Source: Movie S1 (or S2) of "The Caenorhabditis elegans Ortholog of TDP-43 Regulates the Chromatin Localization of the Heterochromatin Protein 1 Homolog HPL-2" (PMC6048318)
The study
The authors use the nematode Caenorhabditis elegans to test what TDP-1, a worm RNA-binding protein, does in RNA interference and at chromatin. They compare wild-type worms with worms carrying the tdp-1(ok803) deletion, the nrde-3(gg66) mutation (NRDE-3 acts in nuclear RNAi), or both.

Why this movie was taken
It is one of a pair of representative movies that go with a swimming (thrashing) assay. Movie S1 is wild type and Movie S2 is the tdp-1(ok803); nrde-3(gg66) double mutant; nothing in the frames says which this is. Worms were grown from embryo at 25°C and filmed under magnification as 1-day-old adults in M9 buffer. There is a single panel with one dark worm on a pale background, with no fluorescent marker, printed clock or scale bar. Frame interval and scale are not given; in the assay, thrashes were counted by hand for 30 s.

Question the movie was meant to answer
How does a worm of this genotype move in liquid, and how often and how regularly does it thrash?

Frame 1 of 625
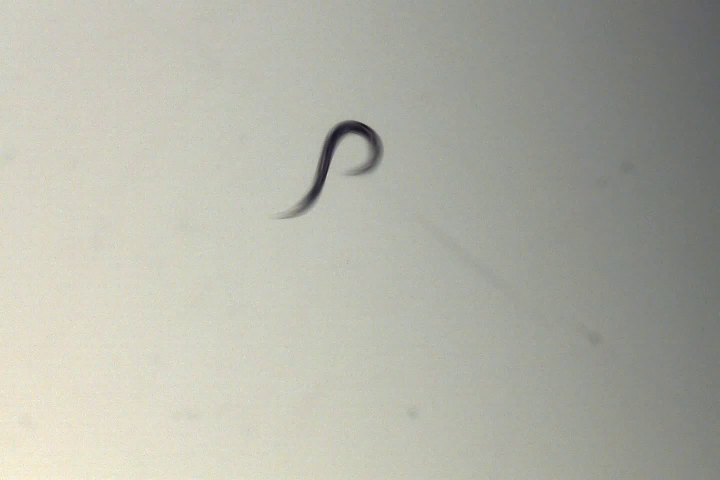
This adult C. elegans swims by bending its body in a dorsal-ventral plane, using 95 body-wall muscle cells arranged in four lengthwise strips that pull against a pressurised body and elastic cuticle. From other work, cholinergic motor neurons excite muscle on one side while GABAergic neurons relax the opposite side, and stretch feedback helps pass each bend from head to tail. In liquid, healthy young adults typically alternate broad C-shaped bends at somewhat under two cycles per second. The assay asks whether that rhythm is normal in this animal, which is either wild type or lacks both TDP-1 and NRDE-3. Those proteins act in RNA regulation, so any motor defect would be an indirect readout of neuron or muscle function.

The worm is already actively thrashing: muscle on one side has curled one half of the body into a deep hook, while the other half curves gently the opposite way. Both tapered ends are smeared while the midbody is sharper, so the ends are probably sweeping quickly during the exposure. The body shows neither limpness nor rigid coiling, but one posture cannot give rate, regularity or genotype, and I cannot yet tell head from tail.

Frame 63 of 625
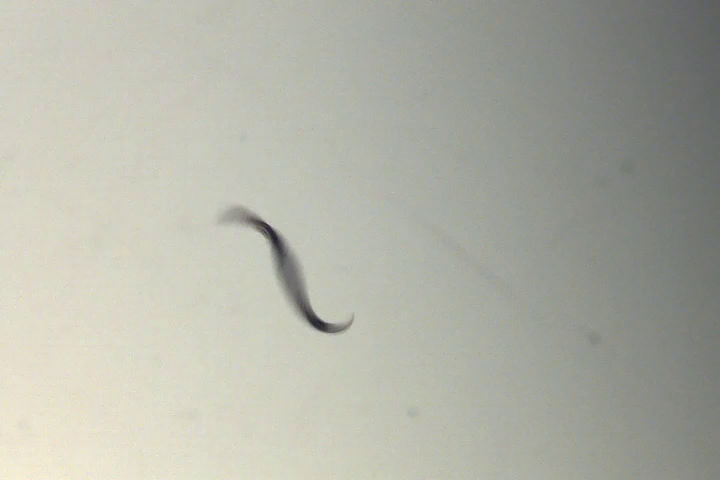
The worm keeps swimming, and its motor circuit drives strong bends on both body sides, deepest on one of them. From the first hook it opens through a shallow opposite curve, winds into an almost closed ring, reverses into a C, closes into a second ring on the same side, opens into another C and ends as an S. Such reversals require dorsal and ventral muscles to contract in turn while the opposing side relaxes. The same end switches sides first each time, at intervals of about 23-26 frames, so these are two full cycles of a wave running toward the other end.

In the current S, the midbody is strongly smeared between two sharper regions. This suggests the middle is sweeping sideways while neighbouring regions move little, as expected when a bend is reversing or travelling along the body, so fast motion is not confined to the tips.

The worm has also shifted by about half a body length while the background specks stayed put. Swimming probably contributed, but drift in the buffer could too. The rings are far deeper than the opposite curves, an early hint of a dorsal-ventral bias. Without a frame interval the cycle gives no rate, and head, tail and genotype remain unclear.

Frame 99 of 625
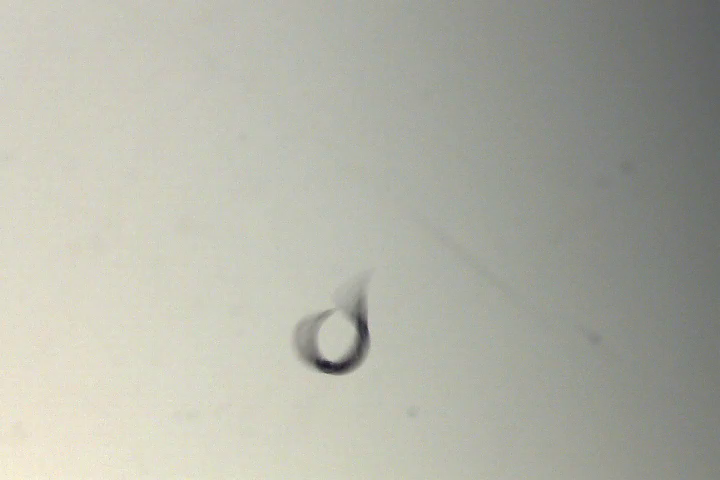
The motor circuit keeps producing full alternations between the two body sides, now with regular timing. The worm forms an upward-opening hook that closes into a ring, opens into a shallow S, bends fully the other way into a deep arch, and then repeats the hook and the ring about 26 frames after the first pair. Each bend is deepest at one end, then shifts toward the other as the first end reverses. That order fits a travelling wave of muscle contraction with the opposing side relaxing, and no limp or paused posture appears.

The end where bends start also faces the direction in which the body shifts, so it may be the head. Its fine taper looks more like a tail, however, so polarity remains unsettled.

The current ring is just opening as one end sweeps outward, nearly a copy of the previous ring's release, so the deep bend repeats faithfully from cycle to cycle. The opposite arch is also deep this time, so any one-sided bias is not absolute. Genotype remains open.

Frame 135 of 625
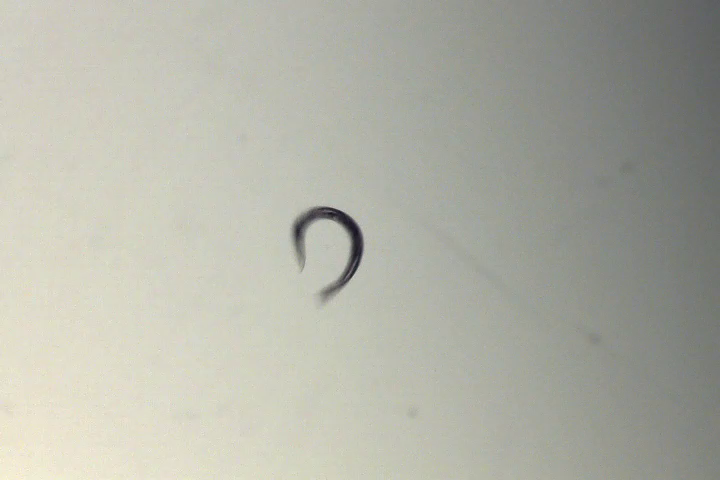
The motor circuit delivers another full alternation, again as a wave of contraction travelling along the body. After the ring opens into a shallow arch, muscle on the first side bends the leading end into a hook while the rest stays gently curved the other way; contraction then spreads until the worm is almost a ring. Six frames later that side has relaxed and the body curves shallowly the opposite way. The leading end then hooks again through an S, and the current C, already nearly a ring, is a new bend on the first side.

The leading end switches to that side about every 20 frames here, slightly faster than before. At ordinary video speed this would be about 1.2-1.5 cycles per second, below the usual healthy rate, but the frame rate is unknown. The opposite bend is genuinely shallow, because the body passes through its extreme without curving further.

In sharper views the leading end carries a pale stretch of roughly a sixth of the body before the darkest band, whereas the other end stays dark almost to its tip. That fits a pharynx, about 130 µm of a 900 µm adult (PMC4856095), followed by the intestine, so the leading end is probably the head despite its fine taper. I see no pause or rigid posture, and genotype remains open.

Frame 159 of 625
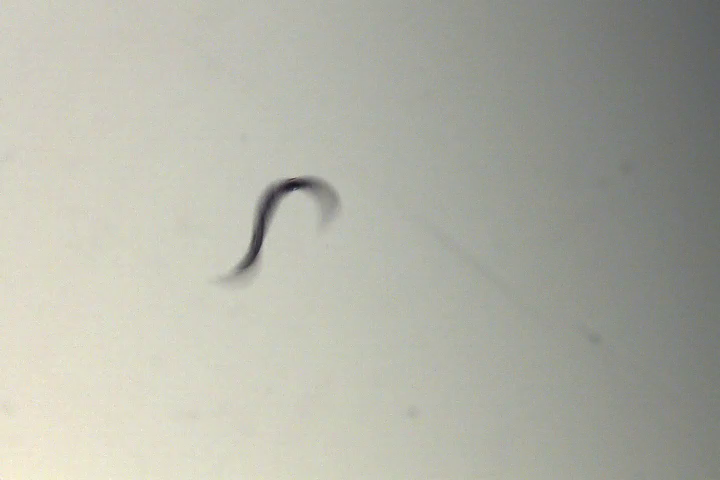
The motor circuit completes about one more full cycle, and the travelling wave of muscle contraction is easy to follow. The C-shaped bend relaxes first at the leading end while the other end is still hooked. Opposing muscle then pulls the leading end into a hook the other way, and that bend passes toward the rear as the front reverses again, curling the worm into a tight ring. The current S repeats the first stage, with the front already unbending as the rear hooks.

Similar postures return after about 20 frames, so the tempo is holding. The consistent order of bends makes a backward-running sampling illusion unlikely, and the body again shifts toward the leading end, as expected if that is the head.

Bends are again deeper on one side, hinting at a dorsal-ventral bias: the ring closes almost fully, while the opposite bend stays an open J. Neither true rate nor genotype can be read from this.

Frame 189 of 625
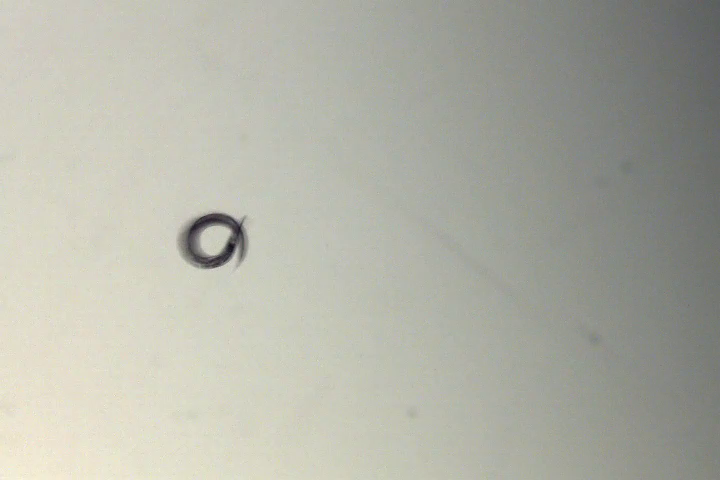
The worm's swimming rhythm is interrupted here: after one normal alternation, muscle along one side contracts through nearly the whole body and holds a coil. The leading end first hooks while the rear unbends, making a U, then flicks the opposite way. That new bend spreads rearward through an S into a ring. The leading end then tucks inside the rear, and the ends overlap and cross. Earlier rings opened within about six frames, whereas this one lasts at least ten, so it breaks the 20–24-frame cycle.

The coil is not rigid, because the leading end keeps advancing across the rear and the midbody is now smeared again, perhaps as it begins to open. Underneath, the leading end probably failed to switch sides on time. In other work, deep omega-like turns reorient healthy worms, while repeated coiling can signal unbalanced dorsal-ventral control. One coil separates neither possibility nor genotype, though it strengthens the suggested one-sided bias. Its recurrence would be more telling.

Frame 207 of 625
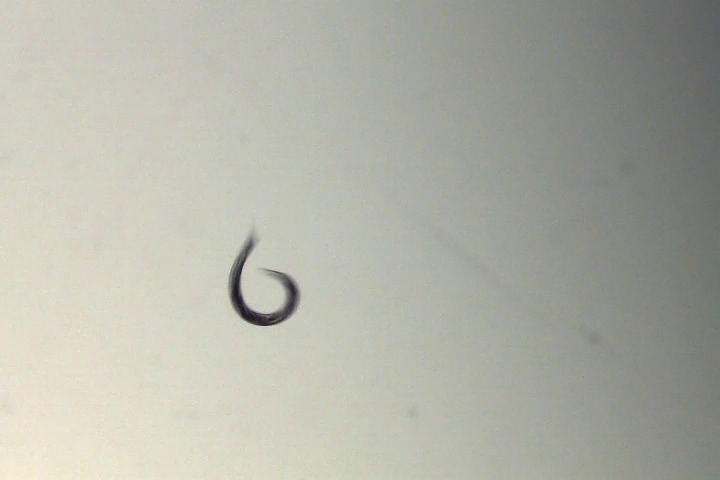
The motor circuit breaks out of the coil and resumes swimming at once. Within about four frames the ring opens into an extended S, so the contracted side could relax promptly; elastic recoil of the cuticle and pull from opposing muscle probably both helped. This makes the coil look more like a late switch or a turn than a lasting block of relaxation.

A shallow bend then passes from the leading end through the midbody into a C, and about nine frames after the S the leading end hooks the opposite way. That is roughly half of a 20-frame cycle, so the earlier rhythm returns. The new bend spreads rearward and deepens until the worm is nearly a ring again, far deeper than the bend before it, supporting uneven dorsal and ventral bending.

The body again shifts toward the leading end, and that end again shows the pale stretch and dark band expected of pharynx and intestine. Forward, head-first swimming is therefore the best reading, although the tip itself tapers finely. Genotype stays open.

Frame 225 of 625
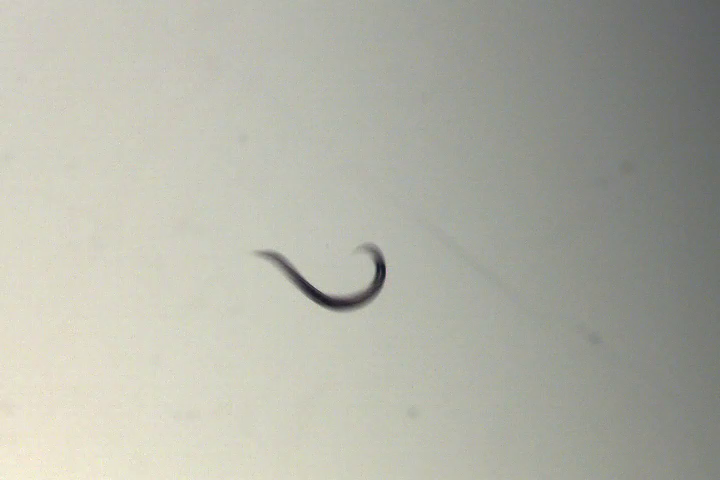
The motor circuit completes nearly another full cycle without repeating the long coil. The ring tightens slightly, then opens within three frames as the leading end bends the opposite way while the rear is still hooked, so relaxation and opposing contraction again begin at that end. The body settles into a broad, shallow arch before the leading end flicks back, and a deep hook on the favoured side spreads into the midbody. The worm is now just short of the ring stage, which fits the 20-frame cycle.

The arch changes little over three frames, so a deep opposite peak was probably not missed. This strengthens the case for a dorsal-ventral bias, perhaps from unequal motor drive or a turning path. Bends linger near their extremes and switch quickly, as expected of an oscillation.

The body again shifts toward the leading end, whose pale tip region still matches a pharynx better than a tail. Head-first swimming with waves passing rearward fits all of this, while genotype remains open.

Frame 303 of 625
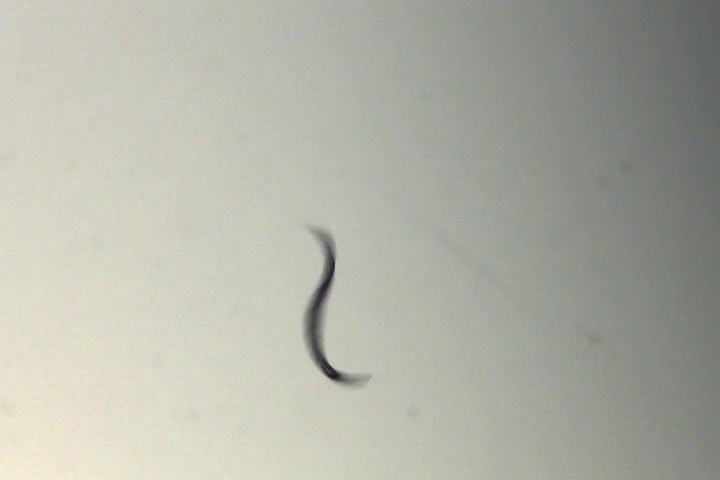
The motor circuit now makes deep coiling a repeated part of swimming. After the hook, the worm winds into a spiral with overlapping ends and stays there for roughly 14 frames, opens into an S, coils again with the leading end tucked inside, straightens to a shallow wave, closes into a near-ring, swings into an open C on the other side and is now an S once more. This weakens my earlier reading of the first coil as a single late switch or turn. The coils all lie on the side that formed the earlier rings, as expected if dorsal and ventral drive or relaxation is unbalanced. Repeated turning by a healthy worm remains possible: in crawling worms deep omega and delta turns are both ventrally biased (PMC5030097).

Relaxation still works: each coil opens abruptly, with the inner end sweeping out in a broad smear. The long spiral stretches that cycle to about 37 frames, after which the leading end switches about every 22 frames, so the coil delays single cycles rather than slowing the whole rhythm. The body changes heading repeatedly yet ends less than a fifth of a body length away, so this bending yields poor propulsion. Genotype remains open.

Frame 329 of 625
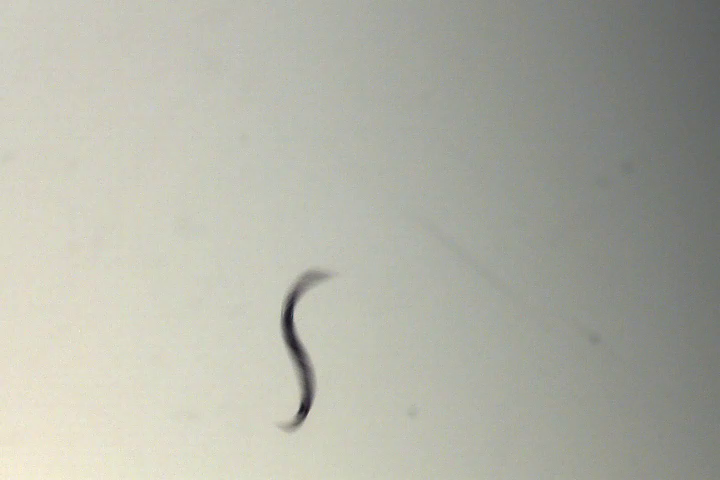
The motor circuit now produces its most regular, balanced swimming so far. Over about one and a half cycles, dorsal and ventral muscles trade open C bends through intervening S shapes, with no coil. Each bend starts at the leading end, fills the body, then persists at the rear as the leading end switches sides. During one switch, the midbody sweeps into a broad smear between two sharper, slower regions, as expected of a travelling wave.

Corresponding postures recur after about 18 frames, faster than during the coiling. At an assumed 25-30 frames per second, this is about 1.4-1.7 cycles per second, nearer the usual healthy range.

The deeper C, turning through roughly 175 degrees against 120, is now on the side opposite to the earlier coils. The dorsal-ventral bias is therefore not fixed, and both sides can contract and relax fully. The worm also advances about a fifth of a body length toward the leading end, so poor propulsion may accompany coiling specifically. That supports the leading end as head, and the finer-looking taper at the rear now agrees. Genotype remains open.

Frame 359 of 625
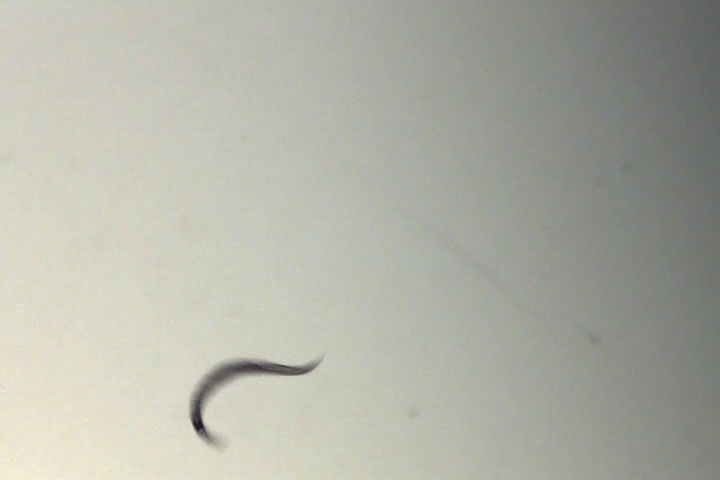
The motor circuit holds the regular rhythm for nearly two more cycles, still without coiling. The leading end hooks to one side and the bend fills the body as a J. That end then flicks across while the rear keeps the old curve, and the midbody sweeps so fast between the two slower ends that it smears. A nearly matching J returns about 18 frames later, and the following reversal also comes about 18 frames after its predecessor, so the tempo of the last bout is unchanged. Motor neurons and stretch feedback are therefore probably passing each bend rearward with steady timing.

The repeating J is the deeper hook, turning through about 175 degrees, while the opposite bend peaks as a broad C of roughly 90. The J lies on the side opposite to the earlier coils, so the bias has switched sides rather than faded. The worm advances by about a third of a body length toward the leading end, supporting the idea that coiling is what costs propulsion. The trailing end draws out finely like a tail, strengthening the case that the worm swims forward, head first. Intermittent coils between good bouts leave genotype open.

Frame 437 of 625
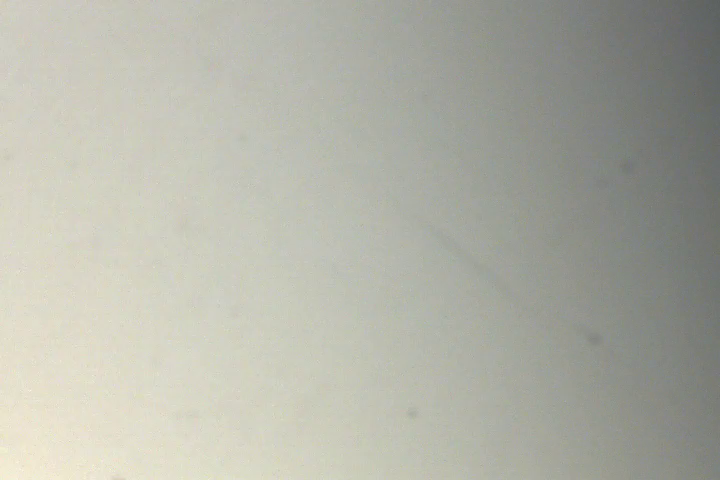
The worm propels itself out of view, leading end first and fine taper last, so sustained thrashing now turns into real travel. That exit order strengthens the case for head-first swimming. While still fully visible, it deepens the open C, switches into a J on the other side, and then passes through an S as the leading end flicks over again. Dorsal and ventral muscles still alternate and no coil is seen.

The visible part keeps repeating its switch about every 19-20 frames as it crosses the edge, so the rhythm continues at almost the tempo of the last bout. Each cycle carries the body roughly a quarter of its length further, supporting the idea that balanced bending pushes the worm along whereas coiling wastes effort.

The front end briefly shows again at the edge while the rear is still in view, so the body is bent back on itself rather than straight. By the current frame the worm is almost entirely gone while the background specks remain in place, so it left rather than stopped. Genotype remains open.

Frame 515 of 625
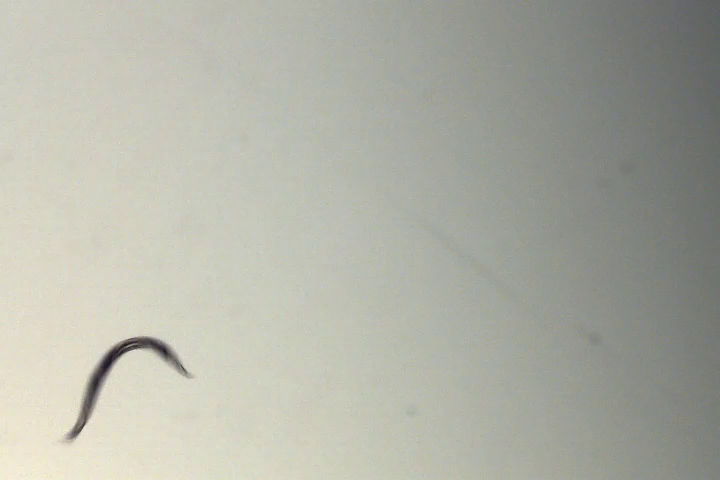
The worm swims back into view still thrashing, so its disappearance was travel rather than a stop in the rhythm. It is missing for only a few frames. The end that returns first has a rounded pale tip with banding and then a dark patch, which matches the head, with its pharynx ahead of the intestine. The worm therefore probably turned round along the edge and came back head first.

Once visible, the head hooks to one side, swings into a C on the other, and then bends back until the ends meet in a brief ring. The ring opens within a few frames, and two arches on the same side follow, separated by an open bend the other way, while the body moves about a third of its length. Dorsal and ventral muscles therefore still alternate.

This ring lies on the opposite body side from the earlier coils, unless the worm rolled over while turning, so deep bends are not limited to one side. The arches recur about 16-17 frames apart, one full cycle, while the cycle containing the ring takes about 26 frames. As before, deep closure delays one cycle without breaking the rhythm. Genotype remains open.

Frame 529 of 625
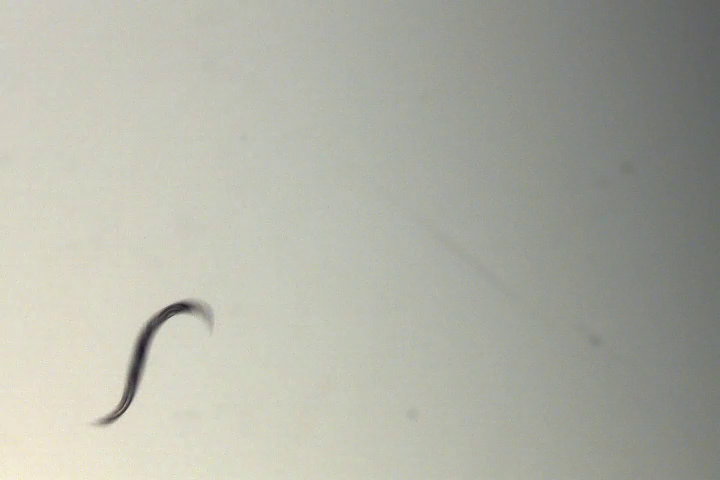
The motor circuit runs almost one full, well-ordered swim cycle, and the contraction wave can be followed from end to end. While the rear keeps the arch, the leading tip flicks to the opposite side. That new bend grows at the front, reaches the midbody as a U, then persists only at the rear as the front curls back. By then muscles on opposite sides are active in different regions, giving the current S.

The leading tip changes side about every eight frames, so the cycle is roughly 15–17 frames, matching the earlier regular bout, or about 1.6–2 cycles per second if filmed at 25–30 frames per second. The worm shifts about a fifth of a body length toward the leading end, with bends of similar depth and no coil, again linking balanced alternation to propulsion.

Front-to-rear waves pushing the worm leading end first favour that end as the head, though backing would look similar. Rhythm generation and relaxation are clearly intact here, but genotype remains open.

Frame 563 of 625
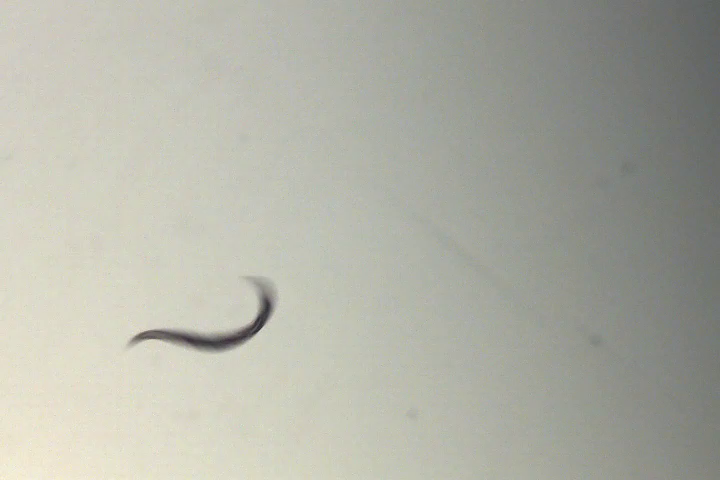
The motor circuit now runs a strikingly repeatable rhythm for about one and a half cycles, with dorsal and ventral bends nearly equal in depth. The leading end hooks to one side and the bend fills the body as a U. That end then flicks across while the rear keeps a slight opposite curve, and the new bend spreads rearward into a mirror-image U. Three successive stages each return almost unchanged 22–23 frames later, and the current J is the third, with its leading tip sweeping again.

The steady wave order makes a faster, undersampled rhythm unlikely, so the cycle has probably slowed from the 15–17 frames of the last bout. At an assumed 25–30 frames per second, that is about 1.1–1.4 cycles per second. Slow cycling therefore does not require coiling or one-sided bias. Each side simply takes longer to hand over, perhaps through changing excitatory drive or stretch feedback.

The worm still advances about a fifth of a body length per cycle, leading end first, so wave propagation and relaxation remain effective. Variable tempo alone does not identify genotype.

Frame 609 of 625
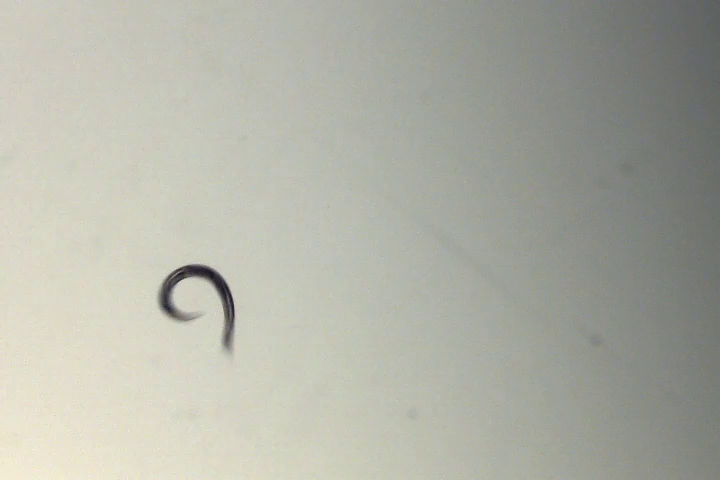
The worm's regular rhythm breaks into another deep coil, then recovers. From the J, muscle on one side contracts until the body forms a ring. The leading end then tucks inside and meets the midbody, tightening into a loop that lasts about 14 frames, long enough for the inner tip to slide across the body and protrude on the far side. Meanwhile the outer end curves slightly the other way, so opposing muscles are active in different regions and this is not whole-body rigidity. The loop then opens abruptly, with the same leading end swinging clear while the rear stays hooked, so relaxation still works.

The leading end next bends the opposite way into a broad L, flicks over, and is now hooking again on the coil side. It can be recognised by its pale tip and dark band, so the worm has not reversed its wave direction: the head still leads. The switch to switch interval stretches to about 44 frames, roughly twice the previous cycle.

The body ends only about a tenth of its length away, again linking coiling to poor propulsion. The coil lies on the same side as the early coils unless the worm has rolled over, yet it follows bends of equal depth. That suggests occasional overshoot or turning rather than a constant side bias. In other work healthy worms also make deep turns, so genotype remains open.

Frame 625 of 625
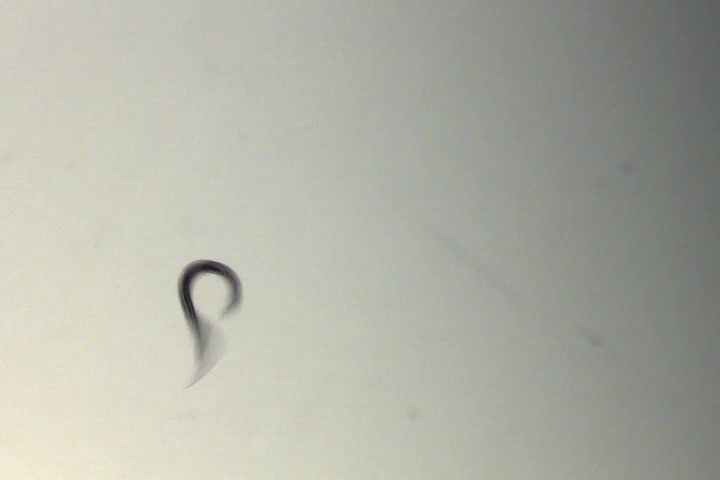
The worm ends the movie with another deep coil, followed by a fast release. Muscle on the hooked side keeps contracting along nearly the whole body, so the hook winds into a spiral within a few frames and stays tight for about ten. Its midbody is sharp at the tightest stage, so the motor circuit is probably lingering at this extreme before switching sides. The inner end then crosses the outer body and, within a few frames, has swung out in a broad, smeared fan while the other end remains curved. Relaxation and opposing contraction therefore begin at one end, probably helped by elastic recoil.

The same end starts both the coil and its release. It is the end with the pale tip, so the head led this sequence as it did the earlier ones.

Overall, the worm alternates sides, passes bends from head to tail and propels itself well, but deep coils repeatedly delay single cycles. Recurrent coiling could reflect impaired dorsal-ventral coordination, but healthy turning would look similar. From this worm alone, and without a stated frame rate, neither the true thrash rate nor the genotype is settled.

